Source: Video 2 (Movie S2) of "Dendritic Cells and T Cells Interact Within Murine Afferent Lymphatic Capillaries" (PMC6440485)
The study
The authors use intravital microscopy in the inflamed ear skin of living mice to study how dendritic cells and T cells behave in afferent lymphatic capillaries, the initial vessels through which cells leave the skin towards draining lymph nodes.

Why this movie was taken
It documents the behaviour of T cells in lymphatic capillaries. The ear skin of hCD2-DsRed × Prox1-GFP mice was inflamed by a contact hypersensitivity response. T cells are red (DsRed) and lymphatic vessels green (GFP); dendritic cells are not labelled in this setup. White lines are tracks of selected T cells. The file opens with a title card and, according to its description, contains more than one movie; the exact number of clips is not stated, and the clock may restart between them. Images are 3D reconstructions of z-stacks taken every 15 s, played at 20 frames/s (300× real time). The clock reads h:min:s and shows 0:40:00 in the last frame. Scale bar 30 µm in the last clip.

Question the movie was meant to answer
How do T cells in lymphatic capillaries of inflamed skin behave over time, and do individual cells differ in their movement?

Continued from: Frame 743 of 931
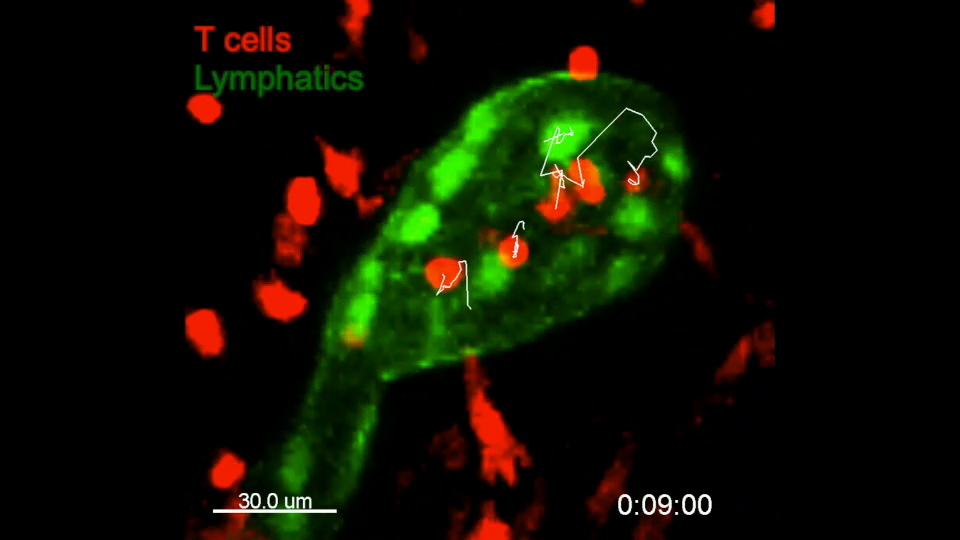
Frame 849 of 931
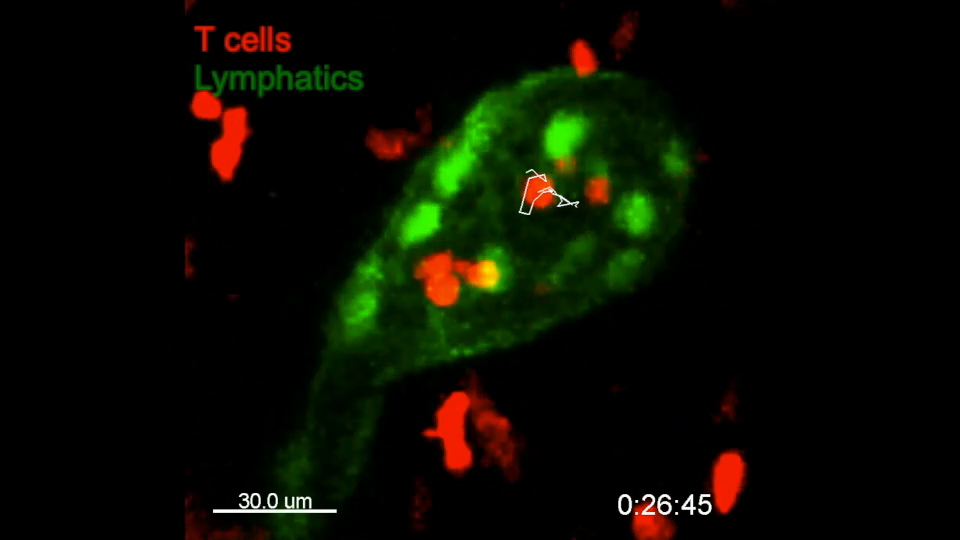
The T cells form a real but short-lived cluster, and it assembles by active crawling. One of the two lower cells leaves, travels roughly 27 µm to the upper wall by 12:00, reverses, and by about 16:15 is back at the endothelial cell body where its partner had remained. A track from the upper group also leads there. From about 18:00 to 23:45 T-cell signal there forms one joined mass about two to three cells in area. It draws out into a chain at 23:45, breaks into separate cells by 25:40, and three appear to touch again at 26:45. The "local" cell of my last note was therefore only pausing.

Convergence from different directions argues against accumulation by flow and favours a local attractant, an adhesive patch or an unlabelled dendritic cell, though membership cannot be followed continuously. Another T cell loops within about 15 µm below the large endothelial cell body, perhaps a second site of retention.

One bright interstitial T cell can be followed across the vessel. It squeezes over the upper border at 21:00, its round front inside and a thin rear outside, crawls along that wall to the neck by 23:45, and is outside the opposite side by 25:40. The hourglass shape suggests entry and then exit, but passage at another depth is possible. The round cell at the tip still holds its place.

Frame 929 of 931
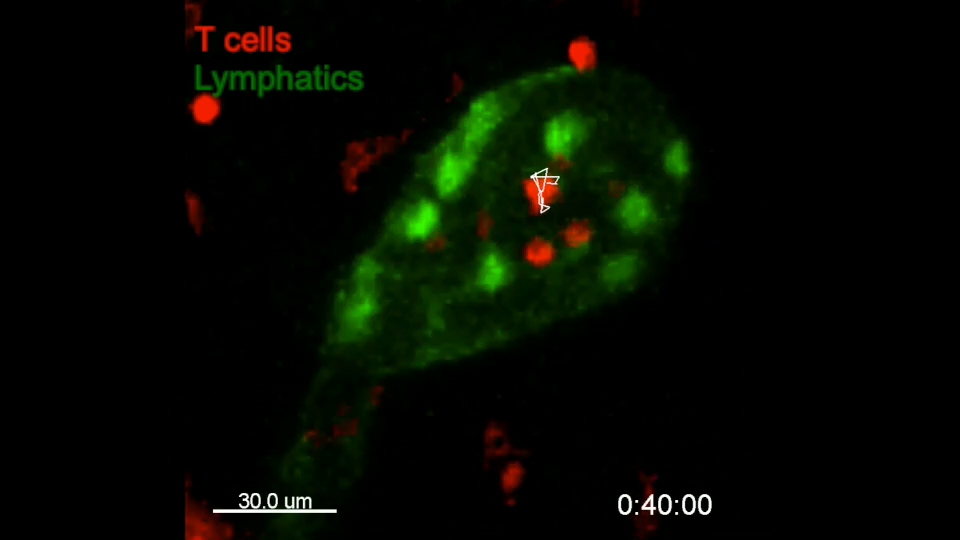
The T cells keep meeting and parting, so what I called a real cluster is a recurring contact rather than a stable clump. The three touching cells move off the thick endothelial cell body by 28:45 and have separated by 31:30. Two small round cells flank it at 33:30, one overlaps it at 38:00, and by 40:00 two lie about 10 µm apart just beside it. Repeated occupancy suggests local retention, perhaps through chemokine, adhesion or an unlabelled dendritic cell, although identities cannot be followed throughout. DsRed and Prox1-GFP both fade strongly, so the late drop in visible T cells need not mean that they left.

The tracked cell stretches, rounds and loops within roughly 20 µm, ending almost where it was at 26:45. It is therefore motile but confined, an intermediate between patrolling and arrest.

The bright interstitial T cell comes back to the vessel. It touches the lower wall at 28:00, straddles it with a tail outside at 28:45, meets the cells at the endothelial cell body by 29:20, crawls up the bulb and leaves over the upper border by about 34:45. Its contact with the others fits entry, luminal crawling and exit, but passage at another depth cannot be ruled out. The round cell at the tip still holds its place. Across the three capillaries, T cells patrol, stall and regroup, showing that lymph flow alone does not set their behaviour.

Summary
Lymphatic capillaries carry cells from inflamed skin towards lymph nodes. Other work shows that CCL21 guides cells there and that LFA-1/ICAM-1 binding speeds T-cell crawling and aids transmigration (PMC8161367). In these vessels T cells mostly behaved as self-driven crawlers, while the endothelium kept its position.

In the first capillary, a T cell lingered beside the wall for about 6.5 min and then patrolled, speeding up from about 13 to 20 µm/min. It reversed repeatedly, passed into the narrower segment around 35:00 and was heading back by 41:30.

In the second, a compact T cell moved about 1 µm/min for nine minutes, then stayed within 1–2 µm from 12:30 to 25:00. It shifted about 4 µm around 25:15, as fainter T-cell signal came to lie against it, and was still held at 29:45.

In the third, T cells converged on an endothelial cell body and formed a joined mass from about 18:00 to 23:45. They separated, three touched again at 26:45, and by 31:30 these had parted.

In all three vessels, other T cells moved in continuous paths across the vessel border, inward and outward, which probably includes real entry and exit.

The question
T cells inside lymphatic capillaries do differ: some patrol, some arrest, and some regroup. The movie answers this partly. Patrolling is clear, because one cell reverses along its track (frames 191, 307 and 383). Arrest is clear for one cell while others pass (frames 385, 501 and 617). Clustering is brief and repeated: a joined group lasted about five to six minutes, then broke and re-formed, and identities cannot be followed throughout (frames 627, 743, 849 and 929).

The evidence rests on a few selected cells in three vessels. It cannot give the frequency of each behaviour, show whether one cell switches between them all, or identify what causes arrest. Projection leaves luminal positions, entries and exits uncertain, and fading in the third clip makes late cell numbers unreliable.

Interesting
1. T cells repeatedly occupied the area around one bright, immobile body in the third capillary. This could mark local chemokine, adhesion or an unlabelled dendritic cell. A GFP-positive phagocyte, which the authors mark in a companion movie of the same reporter mice, is another possible partner, although this body never moved. Confidence is moderate for the repeated visits and low for the cause, because crowding could produce them. Label dendritic cells and phagocytes, map CCL21 and ICAM-1, block each, and compare dwell times with randomised positions.

2. The patroller passed the constriction and then turned back without a clear downstream bias, perhaps because flow and guidance there are weak. I am fairly sure of the reversals in this cell, but not that they are typical. Track many cells while measuring lymph flow, then change flow or block CCR7.

3. Several T cells crossed vessel borders in both directions. One in the second capillary went from lower to upper wall in about four minutes, bending around an endothelial cell body. In the third, one bright cell crossed the vessel outline twice, touching the clustered cells on its second pass. Entry may therefore be reversible, so that capillaries exchange T cells with the skin as well as draining them; other work reports occasional T-cell exit (PMC8161367). Confidence is high for the paths in projection and moderate at best for true crossing, since cells above or below the vessel would look similar. Label endothelial junctions and basement membrane, and score crossings in three dimensions.

